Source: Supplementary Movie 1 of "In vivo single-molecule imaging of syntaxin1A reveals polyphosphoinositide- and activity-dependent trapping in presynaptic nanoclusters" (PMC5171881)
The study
The authors express syntaxin1A (Sx1A), a presynaptic membrane protein of the vesicle fusion machinery, fused to the photoconvertible protein mEos2 under the endogenous Sx1A promoter. They image it in dissected, living third-instar Drosophila larvae and test what affects its movement and organisation.

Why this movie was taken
It is the basic demonstration of the imaging method (sptPALM), on a type-I bouton of abdominal muscle 6. No stimulation or mutation is mentioned in the caption. A 405 nm laser photoconverts mEos2 molecules; a 561 nm laser excites the converted ones, recorded in the red-emitting channel under slightly oblique illumination. The two panels are not explained in the caption: left (green) is probably the low-resolution image of unconverted mEos2, apparently a still for reference; right (grey) is probably the single-molecule recording of the same region. Acquired at 33 Hz and played at that rate; 150 frames, so about 4.5 s if none were skipped. No clock is printed. Scale bar 5 µm.

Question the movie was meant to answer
Can individual Sx1A-mEos2 molecules be detected in a live motor nerve terminal, and where and how do their signals appear over time?

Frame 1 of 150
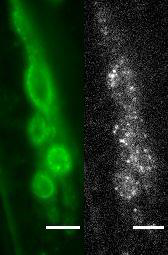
The motor neuron's terminal lies on abdominal muscle 6 as a chain of boutons, the swellings where it releases glutamate. Sx1A is anchored in the neuron's plasma membrane by a single transmembrane segment; from other work, it pairs there with SNAP-25 and with synaptobrevin on the vesicle, and zippering of the three drives fusion. Sx1A also diffuses in the membrane and gathers in nanoclusters, so its mobility probably influences how much is available for fusion. The experiment probes this by converting a small fraction of the Sx1A-mEos2 and following individual molecules until they bleach.

In the unconverted pool, Sx1A outlines an elongated bouton and three rounder ones, about 3 µm across, with dimmer interiors, as expected of a protein held mainly in the surface membrane. Brighter patches on some boutons could be local enrichment or membrane folded or seen edge-on. Converted Sx1A is already present: diffraction-limited spots lie over the same boutons, several along their margins, and are sparse in the surrounding muscle. Many spots overlap above a haze, so the brightest may be several molecules close together, whether clustered or merely superimposed in projection. One frame cannot tell mobile from trapped molecules; that needs their persistence and displacement over the following frames.

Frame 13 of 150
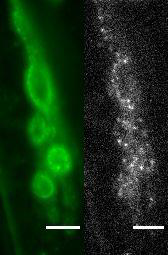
Over about 0.36 s the visible set of Sx1A molecules turns over while the boutons hold their shape. The bright group on one margin of the elongated bouton thins out, while spots appear at that bouton's lower end and along the axon above it. Even at about 0.4 µm²/s, a value measured for syntaxin1A in cultured cortical varicosities (PMC4284649), Sx1A would spread only about 0.8 µm in this time, so it probably did not travel across the bouton. More likely, some mEos2 molecules bleached, blinked or left focus around the curved membrane, while others were newly converted or recovered from a dark state.

Two places behave differently. On the third bouton's lower margin, over a brighter punctum in the unconverted pool, one site is lit in every frame within about 0.12 µm. A molecule diffusing at 0.1 µm²/s, my benchmark from here on, would typically cover nearly 0.4 µm. Signal also recurs along the second bouton's lower edge through most of the interval. Both fit Sx1A being held locally, perhaps in a nanocluster or SNARE complex, but successive molecules in Sx1A-rich or edge-on membrane would look similar. New spots still arise mostly over the terminal, supporting their identity as neuronal Sx1A.

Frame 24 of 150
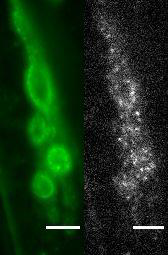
Sx1A now shows both sides of its behaviour: rapid turnover of the visible molecules, and a few that stay put. In the axon above the elongated bouton, one spot is bright within the first two frames and stays within about 0.1 µm for 0.15 s, then dims by about a third and lies roughly 0.2 µm away through frame 24. Free diffusion at the benchmark rate would give about a quarter of a micrometre in 0.15 s, so this molecule may have been slowed or confined, though one short path cannot prove it and the dimmer signal may come from a successor.

On the elongated bouton, Sx1A lights up along one margin and fades, and the opposite margin then brightens. Crossing the bouton in about 0.1 s is implausible, so these are probably different molecules in edge-on membrane. The second bouton's lower edge proves to hold at least two sites about 0.9 µm apart. The outer one fades around frame 18 and is bright again by 23–24, while a dimmer one stays detectable throughout within roughly 0.15 µm. Repeated detection along a preferred or edge-on stretch therefore fits better than one molecule held there.

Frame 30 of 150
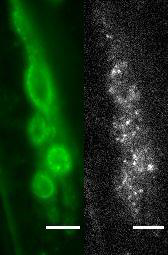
Individual Sx1A molecules are now easier to pick out, because one behaves as a single fluorophore should. On the edge of the lowest bouton, a spot appears at frame 26, stays put for four frames (about 0.1 s), and is gone in the next. That abrupt loss fits one mEos2 bleaching or entering a dark state, though leaving focus is possible.

Elsewhere Sx1A signal persists: one site on the third bouton's lower margin stays lit from frames 25 to 30, brightest near the end, while its neighbours fade. Another holds at the upper shoulder of the elongated bouton as the opposite margin dims. The brighter site probably contains several molecules, perhaps a nanocluster, but edge-on membrane would also superimpose them.

The lowest bouton's spot strays no more than about 0.05 µm, when free diffusion at the benchmark rate would typically give about 0.2 µm. That hints at a slow or held Sx1A, but four frames are too few to decide.

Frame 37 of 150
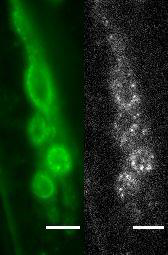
Converted Sx1A now maps the bouton surface itself. By the end of this interval (about 0.2 s), its molecules form a ring around the third bouton with a dimmer centre, much like the unconverted pool. This supports Sx1A sitting mainly in the plasma membrane, although a margin seen edge-on also packs more membrane into each pixel.

The third bouton's lower margin stays lit but changes: its one dominant site weakens, then signal spreads among several neighbouring spots. That fits several molecules switching on and off along a stretch of membrane better than one stable cluster. The elongated bouton's shoulder is steadier: lit since frame 26, it stays within about 0.12 µm until 36 and is not detected at 37, when free diffusion would typically give about 0.35 µm. A dim spot in the axon strays less than 0.05 µm from frames 31 to 37. Both are candidates for slow or held Sx1A.

Beside the lowest bouton, an isolated molecule appears faintly at frame 31, shines in the same place at 32 and 33 and is gone by 34, probably bleached or dark. It lies outside the bouton, over a faint strand in the unconverted image, so it may belong to an out-of-focus neuronal branch; a non-specific emitter is possible.

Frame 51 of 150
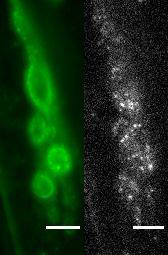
The terminal keeps sampling its Sx1A by turnover, but one stretch of membrane is used repeatedly. On the third bouton the ring breaks up within 0.15 s, yet its lower outer margin stays lit, weakens as signal spreads up that side around frames 44–46, then brightens again at frames 47–48 and stays bright to 51. Bleaching and blinking of different molecules would produce this. The recurring sites roughly match discrete brighter puncta in the unconverted pool, so local enrichment, perhaps nanoclusters, now looks somewhat more likely than edge-on membrane alone, which would tend to brighten the whole rim.

Elsewhere, Sx1A gathers at the lower end of the elongated bouton late in the interval, and a row of molecules lines the second bouton's lower side at frame 51. Both are too sudden to need long-range diffusion.

Below the lowest bouton, over a faintly labelled strand, one site is lit in every frame from 44 onward within about 0.2 µm and flares at 47, probably as a second emitter joins. Recurrence there strengthens the case for neuronal branches out of focus.

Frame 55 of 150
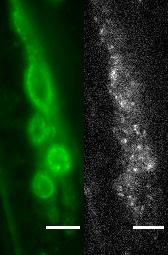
Sx1A molecules near one another on the terminal go dark independently, even within a single membrane stretch. The row along the second bouton's lower side breaks up within about 0.1 s: its middle fades, while the end farthest from the third bouton stays lit, with varying brightness, to frame 55. Separate molecules bleaching or blinking explain this better than a row moving together. Another group flickers over the small lobe beside this bouton, suggesting that its membrane also carries Sx1A.

The third bouton's lower outer margin remains occupied throughout, though its brightest point changes shape and weakens. This adds to the evidence for a repeatedly sampled, Sx1A-rich site, but does not show that any molecule is immobilised: free diffusion would cover only about 0.2 µm in this time.

On the elongated bouton, the lower group thins while the upper side margin brightens sharply between frames 54 and 55. One frame is far too short for transfer between them, so different molecules probably switched on, through conversion or recovery from a dark state.

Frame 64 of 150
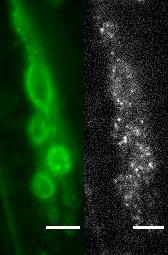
Sx1A keeps being detected at the same few places on the terminal, though probably not as the same molecules. Along the second bouton's lower side, Sx1A is nearly dark by frames 57–58, then a row lights up at frame 59 where one stood at frame 51, and part of it stays lit to frame 64. Such a gap fits new conversion or dark-state recovery at a favoured stretch of membrane, either Sx1A-rich or seen edge-on.

The third bouton's lower outer margin also dims around frame 59, then returns as an arc by frame 63 that breaks into spots a frame later.

The small lobe beside the second bouton holds signal for about 0.24 s, with little displacement but a changing shape. Free diffusion would give roughly 0.3 µm, so several molecules at one site explain this at least as well as one trapped molecule.

The lowest bouton briefly shows a partial ring of Sx1A at frame 58, again consistent with plasma membrane, and molecules gather over the axon by frame 64.

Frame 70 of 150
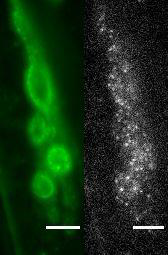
Several Sx1A sites hold position while Sx1A around them turns over, the clearest hint so far of restrained molecules. In the axon, one site strays only about 0.05 µm over the roughly 0.18 s, when free diffusion at 0.1 µm²/s would typically give about 0.27 µm. It has in fact been lit in every frame since 43, about 0.8 s, within 0.2 µm, against an expected 0.57 µm, and it lies over a discrete punctum in the unconverted axon. On the lowest bouton, another appears at frame 66 and stays within about 0.1 µm to frame 70 despite varying brightness. Trapping in nanoclusters or SNARE complexes could do this; so could successive molecules at one Sx1A-rich site, especially over a fixed punctum, or a slower molecule.

The third bouton's lower outer margin behaves similarly, then stops: its brightest point dims at frame 65, recovers in the same place, and is largely dark by frames 69–70. A small number of emitters blinking, then bleaching or going dark, fits this, so the site is not continuously occupied by bright molecules. Along the second bouton's lower side, the far end goes dark at frame 67 while a neighbouring spot lasts, again showing independent loss.

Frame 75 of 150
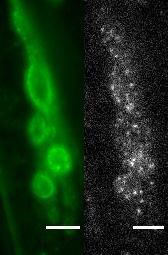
Sx1A on the lowest bouton again shows that a recurring site need not be one lasting molecule. The spot noted from frame 66 fades by frame 73, then signal returns in almost the same place at frame 75. One mEos2 leaving and recovering from a dark state would do this, as would a second molecule in an Sx1A-rich patch. Near that bouton's opposite edge, two neighbouring spots stay put over frames 73–75, too briefly (about 0.06 s) to show trapping.

The third bouton has two sites about 0.6 µm apart on one side that light up with different timing. Its lower outer margin also regains a spot by frame 74, so the earlier darkness was a pause in detection.

Over the strand below the boutons, signal seems to shift nearly 1 µm by frame 72, then holds still. That is too fast for membrane diffusion or typical axonal transport, so different molecules probably lit up in turn.

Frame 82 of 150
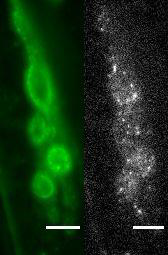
Over one thin strand below the boutons, Sx1A now gives a second well-isolated case for restraint, after the axonal site. Once settled there, the signal is detected in every frame from 74 to 82 within about 0.15 µm, roughly 0.24 s, when free diffusion at 0.1 µm²/s would typically give about 0.3 µm. Few neighbours overlap it, so a slowed or trapped molecule is plausible. It is brightest and elongated around frames 79–81, however, suggesting more than one emitter there, and a second spot lies about 1 µm away at frame 82.

On the small lobe beside the second bouton, signal recurs but shifts by about 0.5 µm. This is possible for a single mobile Sx1A, or for two molecules lighting in turn.

The third bouton's lower margin lights as a band at frames 79–80, which breaks up within a frame or two, leaving signal along its outer side. The elongated bouton's signal meanwhile becomes concentrated toward its lower end. Both again fit independent switching of Sx1A-mEos2 better than coordinated movement.

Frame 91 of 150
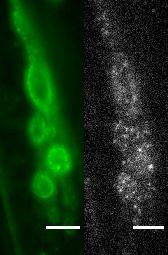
Sx1A at the third bouton's lower outer margin keeps being detected, now with a clearer sign of several molecules. The site is lit through frame 85, splits into a short arc of weaker spots at 87, then is compact again by 89–91 within about 0.3 µm of where it was. Free diffusion would cover about that distance in 0.27 s, so an Sx1A-rich patch sampled by successive emitters fits at least as well as trapping.

On the strand below the boutons, the site stays bright through frame 87, almost vanishes at 88 and is back in the same place at 89, then fades by 91. From 73 to 91, about 0.55 s, it stays within about 0.2 µm of its mean position, when free diffusion would typically give nearly 0.5 µm. This strengthens the case for a slow or held Sx1A that blinks, though successive emitters at one spot remain possible.

Elsewhere, Sx1A briefly rims the lowest bouton around frames 85–87, and a row lines the second bouton's lower margin at 88–89 before fading. The elongated bouton loses its bright spots, leaving mostly diffuse signal, probably many dim, out-of-focus or fast-moving molecules.

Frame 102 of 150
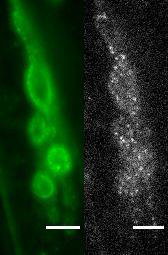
Sx1A recurs independently at two sites on the third bouton's lower margin, about 1.5 µm apart. The outer site stays within roughly 0.3 µm from frame 91 to 100, dimming at 96–98, flaring at 100 and largely dark by 101–102. The inner one, also lit early in the movie, is bright by 93 and weaker but still detectable at 102. Both roughly match brighter puncta in the unconverted pool, which favours small Sx1A-rich patches sampled by successive emitters. Trapping remains unproven, since free diffusion would cover about 0.3 µm in this time.

The elongated bouton regains discrete molecules by frame 93, so its diffuse phase was a lull in bright emitters, not depletion. One site on its side margin is nearly constant in brightness from 96 to 99, then drops abruptly at 100. That looks like one fluorophore bleaching or going dark. By 102, molecules line the axon's junction with this bouton and the second bouton's lower margin, more consistent with new conversion or dark-state recovery than arrival along the axon.

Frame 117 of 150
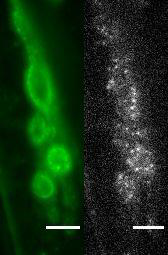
The terminal still supplies fresh Sx1A emitters after about 3.5 s, with no obvious run-down in their number. Ongoing low-level conversion of the unconverted pool, plus recovery from dark states, probably offsets bleaching, keeping up the supply for repeated sampling.

On the elongated bouton, Sx1A lines one margin through frames 107–112, including a site low on that side detected within about 0.4 µm. Free diffusion would cover roughly 0.25 µm in this time, so the site does not require trapping. It is gone by 115, when the opposite margin lights up, becoming a row of discrete spots at 117; another site higher on the first margin stays bright through 114–117. A shift of over a bouton's width in about 0.1 s rules out ordinary diffusion as the link, so these are different molecules.

The third bouton's lower outer margin, dark at 102, regains a bright site by 108, and Sx1A then spreads into several spots along the lower side by 115–117. This again favours Sx1A-rich membrane sampled by successive emitters. The lowest bouton briefly shows a dim-centred ring at 105, consistent with surface membrane.

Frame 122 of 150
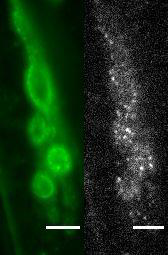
Sx1A at the third bouton's inner lower site now shows why recurrence alone cannot show trapping. The emitter visible there at frame 117 is joined at 118 by a second about 0.7 µm away, and only the second remains by 119. Because both are visible together, this is a handover between molecules, not one molecule moving. The second then stays within roughly 0.1 µm through 122 (about 0.12 s), when free diffusion would typically give about 0.2 µm. That suggests a slow or held Sx1A, but the difference is too small to settle by eye. The outer site, 1.5 µm away, weakens at 118–119 and returns by 120–122, independently.

On the elongated bouton, the row of Sx1A breaks up member by member: its middle is gone within a frame, its lower end after 119, and its upper end weakens by 121. New molecules gather over the second bouton by 121–122, and two light up along the axon at 122. These probably reflect bleaching, blinking and conversion rather than transport.

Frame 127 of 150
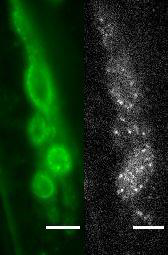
Sx1A at the third bouton's inner lower site now makes a stronger case for restraint. The emitter left after the handover at 119 is still within about 0.15 µm at frame 127, having dimmed only at the end. It is visible throughout those 0.24 s, when free diffusion would typically give about 0.3 µm. A slow or held molecule is plausible, perhaps in a nanocluster or SNARE complex, but successive emitters at this Sx1A-rich punctum remain possible. The outer site nearly disappears at 123, then returns in the same place by 124, so blinking or replacement happens there independently.

On the second bouton, Sx1A at the outer margin holds within roughly 0.1 µm for 0.15 s, while the bright central group fades. One spot in that group is not evident at 125, yet reappears in place at 126: dark-state recovery or a second molecule nearby.

Discrete Sx1A molecules also populate the lowest bouton and the elongated bouton's lower end by 127, again too suddenly for delivery along the axon.

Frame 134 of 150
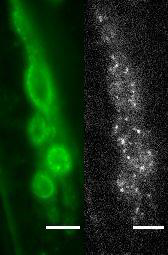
Sx1A at the third bouton's inner lower site is now the strongest case for restraint on a bouton. Since the handover it has been detected in every frame to 134, nearly 0.5 s, and strays no more than about 0.1 µm from its mean position, when free diffusion at 0.1 µm²/s would typically give about 0.4 µm. The site flares and elongates at 131–132, however, suggesting a second emitter. An Sx1A-rich patch containing several molecules, some probably slow or held, fits best; successive emitters at one small punctum could also keep the signal in place. The outer site lapses at 131 and returns at 132, again independently.

The second bouton shows how apparent movement can mislead. A bright spot holds still through 127–129; by 131–132 signal sits about 0.8 µm lower, then appears a similar distance further along at 133–134. Free diffusion covers only about 0.1 µm per frame, so successive Sx1A molecules probably lit up in turn. At the outer margin, by contrast, Sx1A dims at 129–130, brightens in place by 131 and weakens at 132, fitting blinking, bleaching or replacement.

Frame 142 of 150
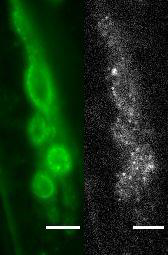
Sx1A now shows one of its best-isolated candidates for a held molecule, on the small lobe beside the second bouton. A spot there stays within roughly 0.1 µm from frame 134 to 140 (about 0.18 s), when free diffusion at 0.1 µm²/s would typically give about 0.27 µm. It dims at 135, recovers in place to a nearly constant brightness, has weakened and shifted by 141, and is gone by 142. One blinking, slowed mEos2 molecule fits, but so would successive emitters.

The third bouton's inner lower site ends its long run. It dims at 135 as another emitter lights nearly 0.9 µm away, with signal higher up at 137–138. One frame is far too short for that distance, so these are other molecules; the loss says nothing about whether the first was trapped. The outer site is bright by 142.

At the elongated bouton's upper shoulder, Sx1A holds one position through 138–142 and roughly doubles in brightness between 140 and 141, becoming the terminal's brightest spot as a neighbour disappears. A second emitter joining the first in the same place explains this best.

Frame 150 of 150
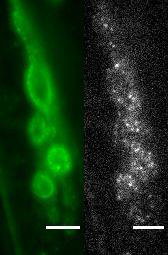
Sx1A at the elongated bouton's upper shoulder is lost in stages: bright through 143, about half as bright through 144–146, and not detected at 147. That supports about two emitters there, bleaching or going dark separately, as single fluorophores should. By 149 Sx1A lights up nearly 1 µm nearer the axon and stays put to 150, probably a different molecule.

On the lowest bouton, one Sx1A site holds within about 0.1 µm from 146 to 150, while a neighbour disappears and another emitter appears on a different side. Free diffusion would typically give about 0.2 µm, so restraint is possible but unproven. The third bouton's outer site weakens at 147–149 and partly recovers at 150, again fluctuating in place.

After about 4.5 s the terminal still supplies discrete emitters on boutons, axon and the strands below. Single-molecule-like Sx1A signals are thus detectable in the living terminal, appearing stochastically, mostly over neuronal membrane and repeatedly at some sites. Separating mobile from trapped molecules requires sub-pixel tracking of many more trajectories.

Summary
The motor neuron holds Sx1A mainly in the plasma membrane of its boutons and axon, where, from other work, it pairs with SNAP-25 and vesicular synaptobrevin to drive fusion, diffusing and gathering in nanoclusters. Here the unconverted pool outlines four boutons, while converted Sx1A appears as spots over the same membrane from the first frame, roughly 45 distinct spots per frame. The visible set turns over quickly: the resemblance between frames falls to a third of its one-frame value within about 0.15 s, and on the lowest bouton a spot lasts about 0.1 s (frames 26–29), then vanishes abruptly. Rings around the third bouton by 1.1 s and the lowest bouton at 1.7 and 3.2 s fit surface membrane. The third bouton's two lower sites are each lit in about two thirds of frames, against a few per cent for a typical point on the terminal, with dark gaps. Jumps of almost 1 µm within a frame or two are too fast for diffusion, so different emitters probably switched on. Spot number and brightness show no clear run-down by 4.5 s, so conversion and dark-state recovery probably offset bleaching. No fusion or synaptic activity is visible.

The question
The movie answers partly. Single-molecule-like Sx1A signals are detectable in the living terminal: spots appear and vanish abruptly (26–30; 31–34; 96–100), one site gains and loses brightness in similar steps (140–147), and neighbours switch independently (51–55; 117–119). They lie mostly over boutons and axon, with some over faint strands below; rings (37, 58, 105) support surface membrane. They appear asynchronously throughout, recurring at some sites (51, 75, 122, 150). It does not prove that each spot is one molecule, because spots overlap and no control data are shown. Nor does it separate mobile from trapped Sx1A. The best candidates (axon 43–70, strand 73–91, third bouton 118–134, lobe 134–140) move less than free diffusion at 0.1 µm²/s would predict. That rate is an assumed benchmark, however: a slower one would explain some of them, and blinking, which mEos2 does (PMC3520911), or successive emitters could explain the rest.

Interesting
First, the third bouton's two lower sites, about 1.5 µm apart, recur independently, more often than any other place on the terminal, and match unconverted puncta. They could be Sx1A-rich patches, perhaps near active zones, where super-resolution imaging of this synapse found Sx1A clusters to be larger and more numerous (PMC4569342). I am confident of recurrence, but not of its cause; folded or edge-on membrane remains possible. Two-colour imaging with Bruchpilot and a uniform membrane marker, plus blink-corrected clustering, would test this.

Second, some sites hardly move: one on the third bouton stays within about 0.1 µm for nearly 0.5 s (118–134), and one in the axon within 0.2 µm for about 0.8 s (43–70), suggesting slowed Sx1A. Confidence is low to moderate, because both lie over fixed puncta where successive emitters would also stay in place. Sub-pixel tracking of many molecules, with fixed-tissue controls and SNARE-binding mutants, could separate confinement from localisation error and successive emitters.

Third, Sx1A molecules also appear over the axon and faint strands beyond the boutons (43–91, 122, 150), suggesting a pool outside boutons. I am fairly confident for the axon, less for the strands. A neuronal membrane marker would identify the strands; compartment-specific tracking could compare mobility, and local photoconversion could test exchange.

